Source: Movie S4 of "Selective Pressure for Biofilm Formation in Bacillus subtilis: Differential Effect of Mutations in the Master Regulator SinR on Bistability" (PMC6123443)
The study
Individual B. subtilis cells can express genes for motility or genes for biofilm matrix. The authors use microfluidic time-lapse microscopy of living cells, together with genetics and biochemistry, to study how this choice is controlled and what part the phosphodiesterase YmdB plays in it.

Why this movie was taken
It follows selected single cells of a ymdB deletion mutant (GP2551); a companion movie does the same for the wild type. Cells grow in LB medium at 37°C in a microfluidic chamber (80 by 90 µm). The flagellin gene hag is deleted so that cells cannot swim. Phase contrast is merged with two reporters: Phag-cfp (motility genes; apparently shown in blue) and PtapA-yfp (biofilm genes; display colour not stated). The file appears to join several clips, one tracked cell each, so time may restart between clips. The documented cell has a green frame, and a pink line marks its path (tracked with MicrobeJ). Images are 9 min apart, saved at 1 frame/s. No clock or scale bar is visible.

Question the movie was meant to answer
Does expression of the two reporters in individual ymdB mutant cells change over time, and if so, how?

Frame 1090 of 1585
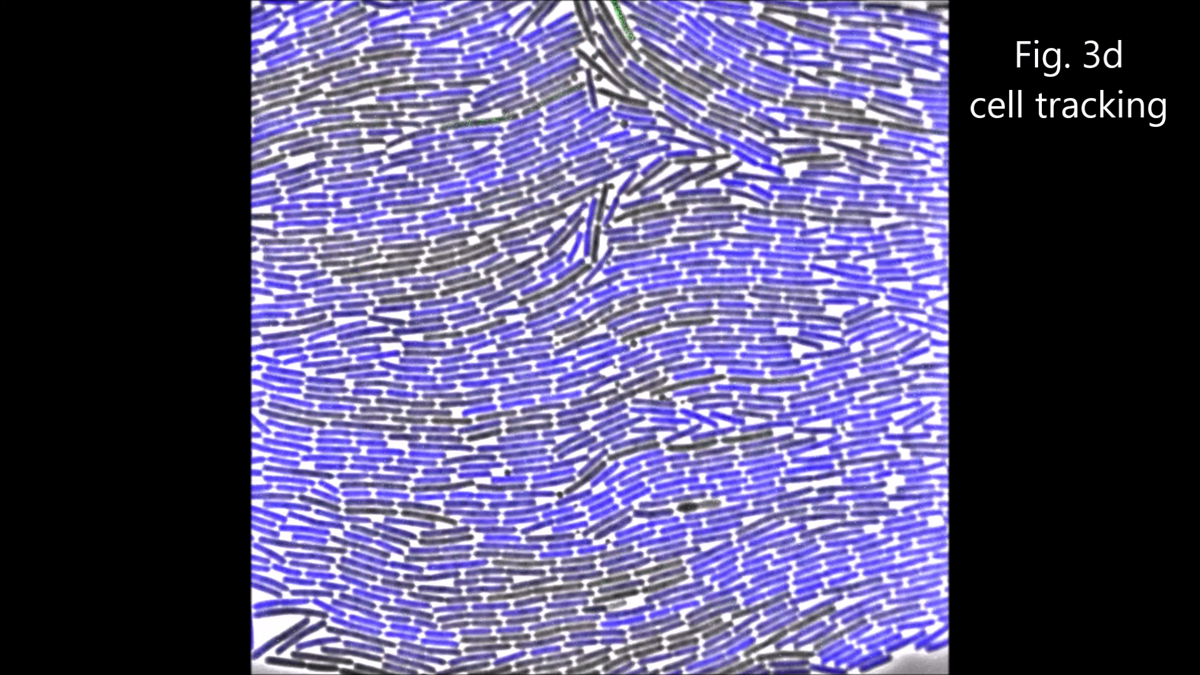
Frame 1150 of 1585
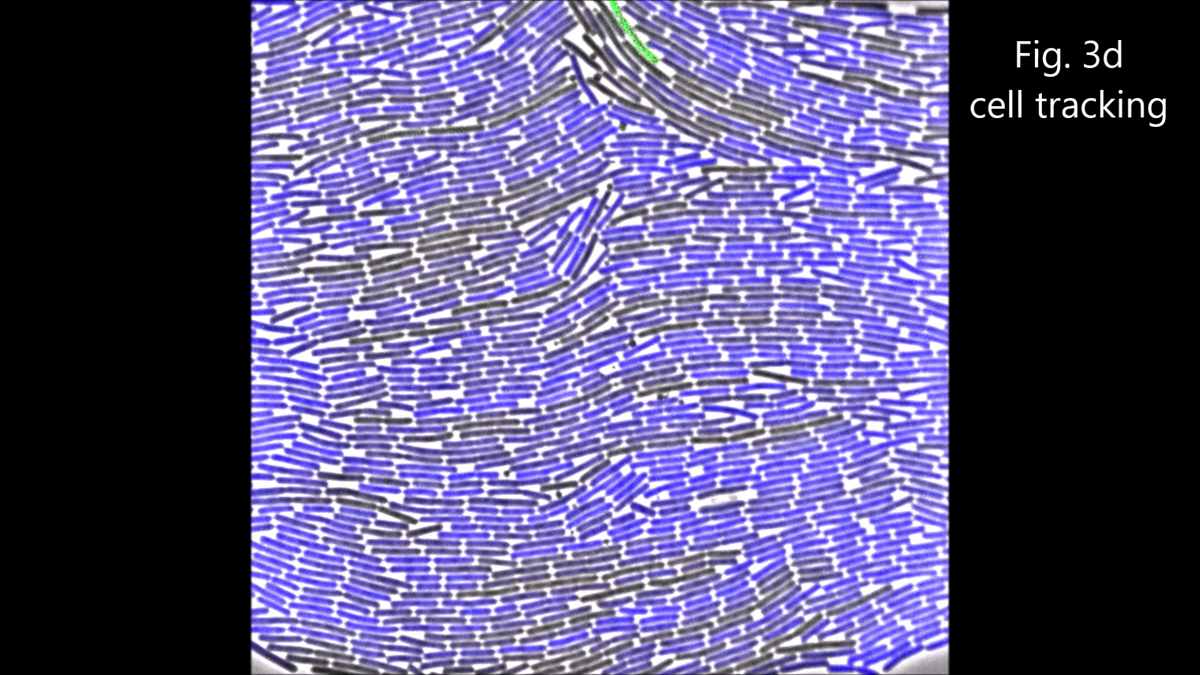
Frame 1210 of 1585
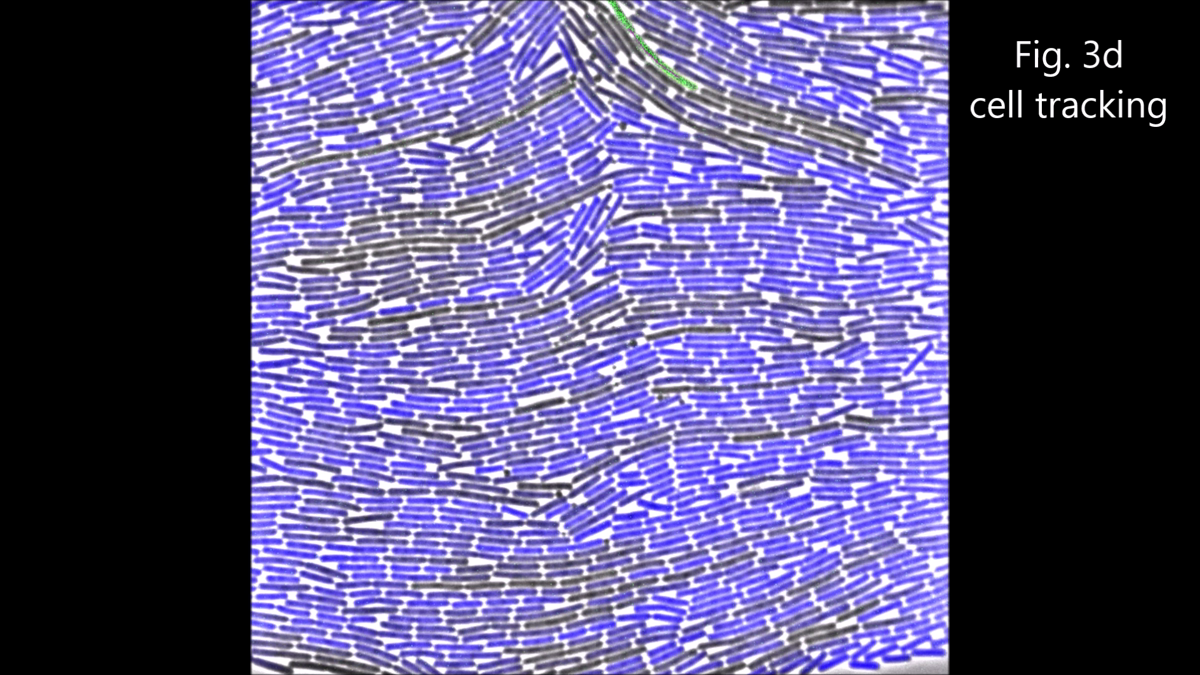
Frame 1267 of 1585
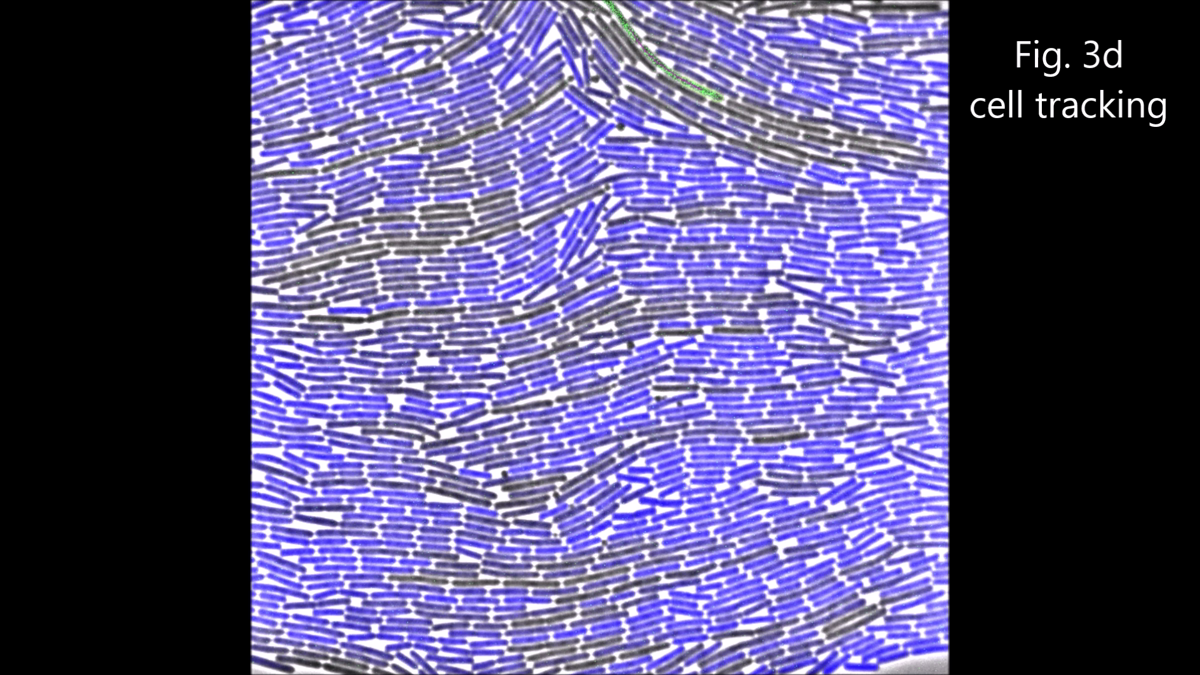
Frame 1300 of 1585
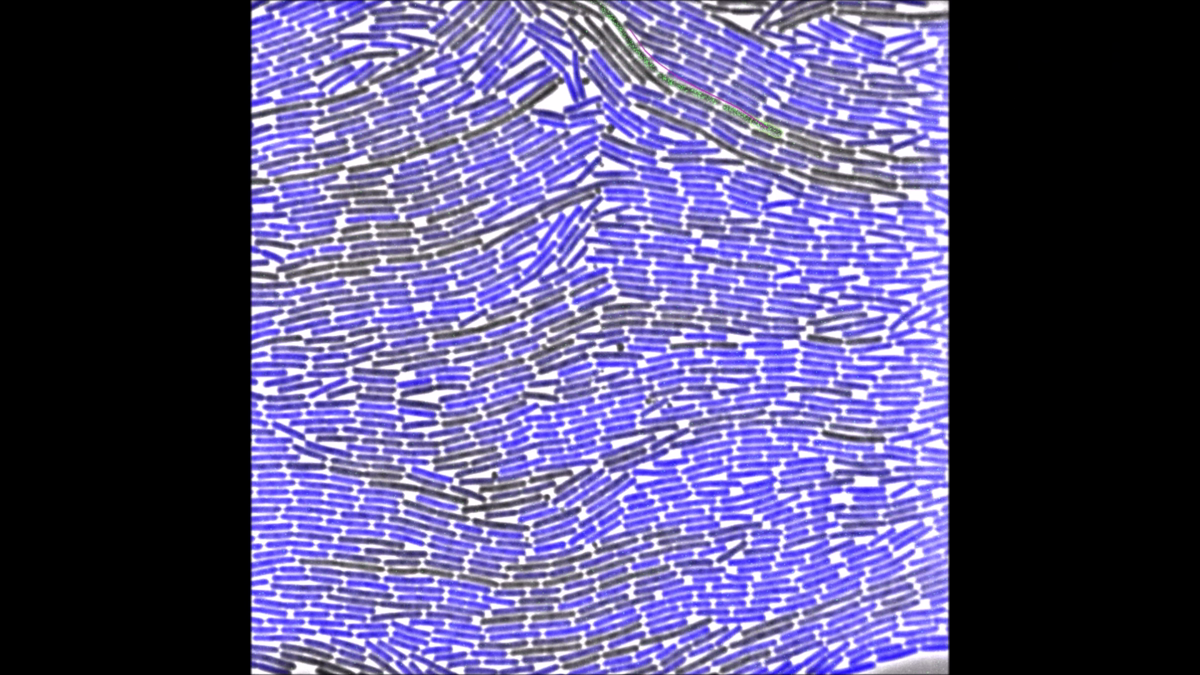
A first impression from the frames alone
Matrix expression without YmdB looks like a brief pulse, so YmdB may set duration as well as entry. Seen: PtapA-yfp goes from a speckle to strong within about two images, then fades from about frame 1194 while the file lengthens, reaching a trace by 1393. The notes' fading rate is close to growth dilution, so tapA output probably stopped soon after the peak. Known: earlier single-cell work on wild type found that the chained, matrix-linked state lasts several generations with a timed memory. Inference: deleting YmdB may shorten the ON state through poorly sustained SlrR, giving an abortive excitable pulse. Rare matrix cells would then reflect both fewer entries and earlier exits. Another matrix-positive lineage stayed bright while in view, so brief pulses are not shown to be general.

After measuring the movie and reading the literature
Brief matrix-gene pulse, already plotted; YmdB's role unsettled
In bacteria lacking YmdB, one family of cells switches a biofilm gene on and then off again within about an hour and a half; the paper already plots this, some wild-type cells do the same and others stay on longer, so the movie cannot say whether YmdB sets how long the gene stays on.

First, what could not be tested: whether the matrix state lasts for less time without YmdB. That needs ON durations from many lineages of both strains that stay in view, with raw intensities. Here there is one mutant field, merged for display, and three of its five YFP-positive lineages leave while still bright. Automatic tracking of wild-type cells was too unreliable for a distribution.

What is seen is one strong pulse. A file of ymdB-mutant cells at the upper junction turns on PtapA-yfp and loses it. The video holds each image for about 30 frames, so the event covers twelve images, about 100 minutes, in the same field as Movie S2. The tip cell shows no green at image 46, a speckle at 47 and is bright by 49; the signal falls from images 51-52 to a trace by 58-60. A second, dimmer mutant lineage also rises and fades.

That tapA output largely stopped near the peak is a reasonable inference. The front segment doubles in length in about 38.5 minutes, and the paper's plotted intensity for this cell halves in 37-43 minutes, as dilution would give. Against this, the display signal halves in about 20 minutes and its integral over the segment falls by half. Display cut-off of faint signal probably explains that, but raw images are unavailable.

The comparison with wild type is mixed. Fig 2C shows a wild-type cell going from dark to matrix-positive to dark, with YFP halving in about 42-58 minutes, and at least three wild-type files in Movie S1 fade by eye. So a brief pulse does not need loss of YmdB. But that is one of four plotted YFP-positive wild-type cells; Figs 2B and 2E keep rising for about 100 minutes, and at least four tracks in S1 stay bright for 12-14 images. Slower growth in S1 and display saturation could contribute. A shorter mutant ON state is therefore neither shown nor excluded, and SlrR is not measured.

The authors call these cells suppressors (Figs 1A, 3B, 3D). No genotype is given. File-wide shut-off fits a heritable sinR lesion awkwardly, though some suppressors in Table S1 are bistable.

The source already plots this lineage in Fig 3D and says tapA-active mutant cells 'appeared only transiently'. A later model has SlrR lengthening matrix bursts, so the mechanism is an existing expectation. The wild-type memory paper could not be opened.

Verdict: observation confirmed and already in the source; dilution reading plausible for one lineage; YmdB-duration reading undecided.

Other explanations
1) YmdB loss shortens the ON state (first reader). For: 2 of 2 mutant lineages whose end is seen are brief; several wild-type cells stay on longer (Figs 2B, 2E); the paper says mutant tapA cells appear 'only transiently'. Against: brief wild-type pulses exist (Fig 2C); 3 of 5 mutant lineages are censored; SlrR not measured. About 0.2. 2) sinR suppressor mutants, the authors' label (Figs 1A, 3B, 3D). For: suppressors arise readily and several in Table S1 are bistable, so an off state is possible. Against: no genotype of these cells; file-wide shut-off is an awkward fit to a heritable lesion. About 0.15. 3) Bleaching, focus or display scaling as the whole cause: under 0.05, since the plotted intensities fade too and another lineage stayed bright; the display does exaggerate speed and completeness. 4) Active loss of YFP: display integral falls, but the plotted rate does not need it; not excluded, low.

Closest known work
PMC6123443 (source, opened): the same lineage and fade plotted, mutant transience stated; does not separate entry from duration. PMC11187747 (opened): a model of matrix bursts in which SlrR raises burst duration and frequency, citing Lord et al. for switching without SlrR; no YmdB in the passages read. PMC6282208 (opened): commentary on the source; no duration claim in the passages read. PMC4019345 (Norman et al., memory of the chained state): not in the open collection, so that comparison is unchecked. PMC10134886: listing only. Left as new: only the untested idea that YmdB itself affects duration, and a growth-dilution reading of Fig 3D.

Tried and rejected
Whole-movie green totals as a duration measure: they jump when lineages leave the view. Display fade as a true decay rate: about 20 min against 37-43 min from plotted intensities. Automatic wild-type tracking: many tracks hop between neighbours (sudden drops to near zero), so no wild-type duration distribution was obtained. Pulse width at half height (about 60 min mutant, about 75 min wild type) mixes display onset with plotted decline, n=1 each, and is kept only as a rough reading. First S2-S4 image matching used wrong panel limits, corrected in a check. My first verdict, 'not supported', was softened to 'cannot tell' because persistent wild-type cells speak against it.

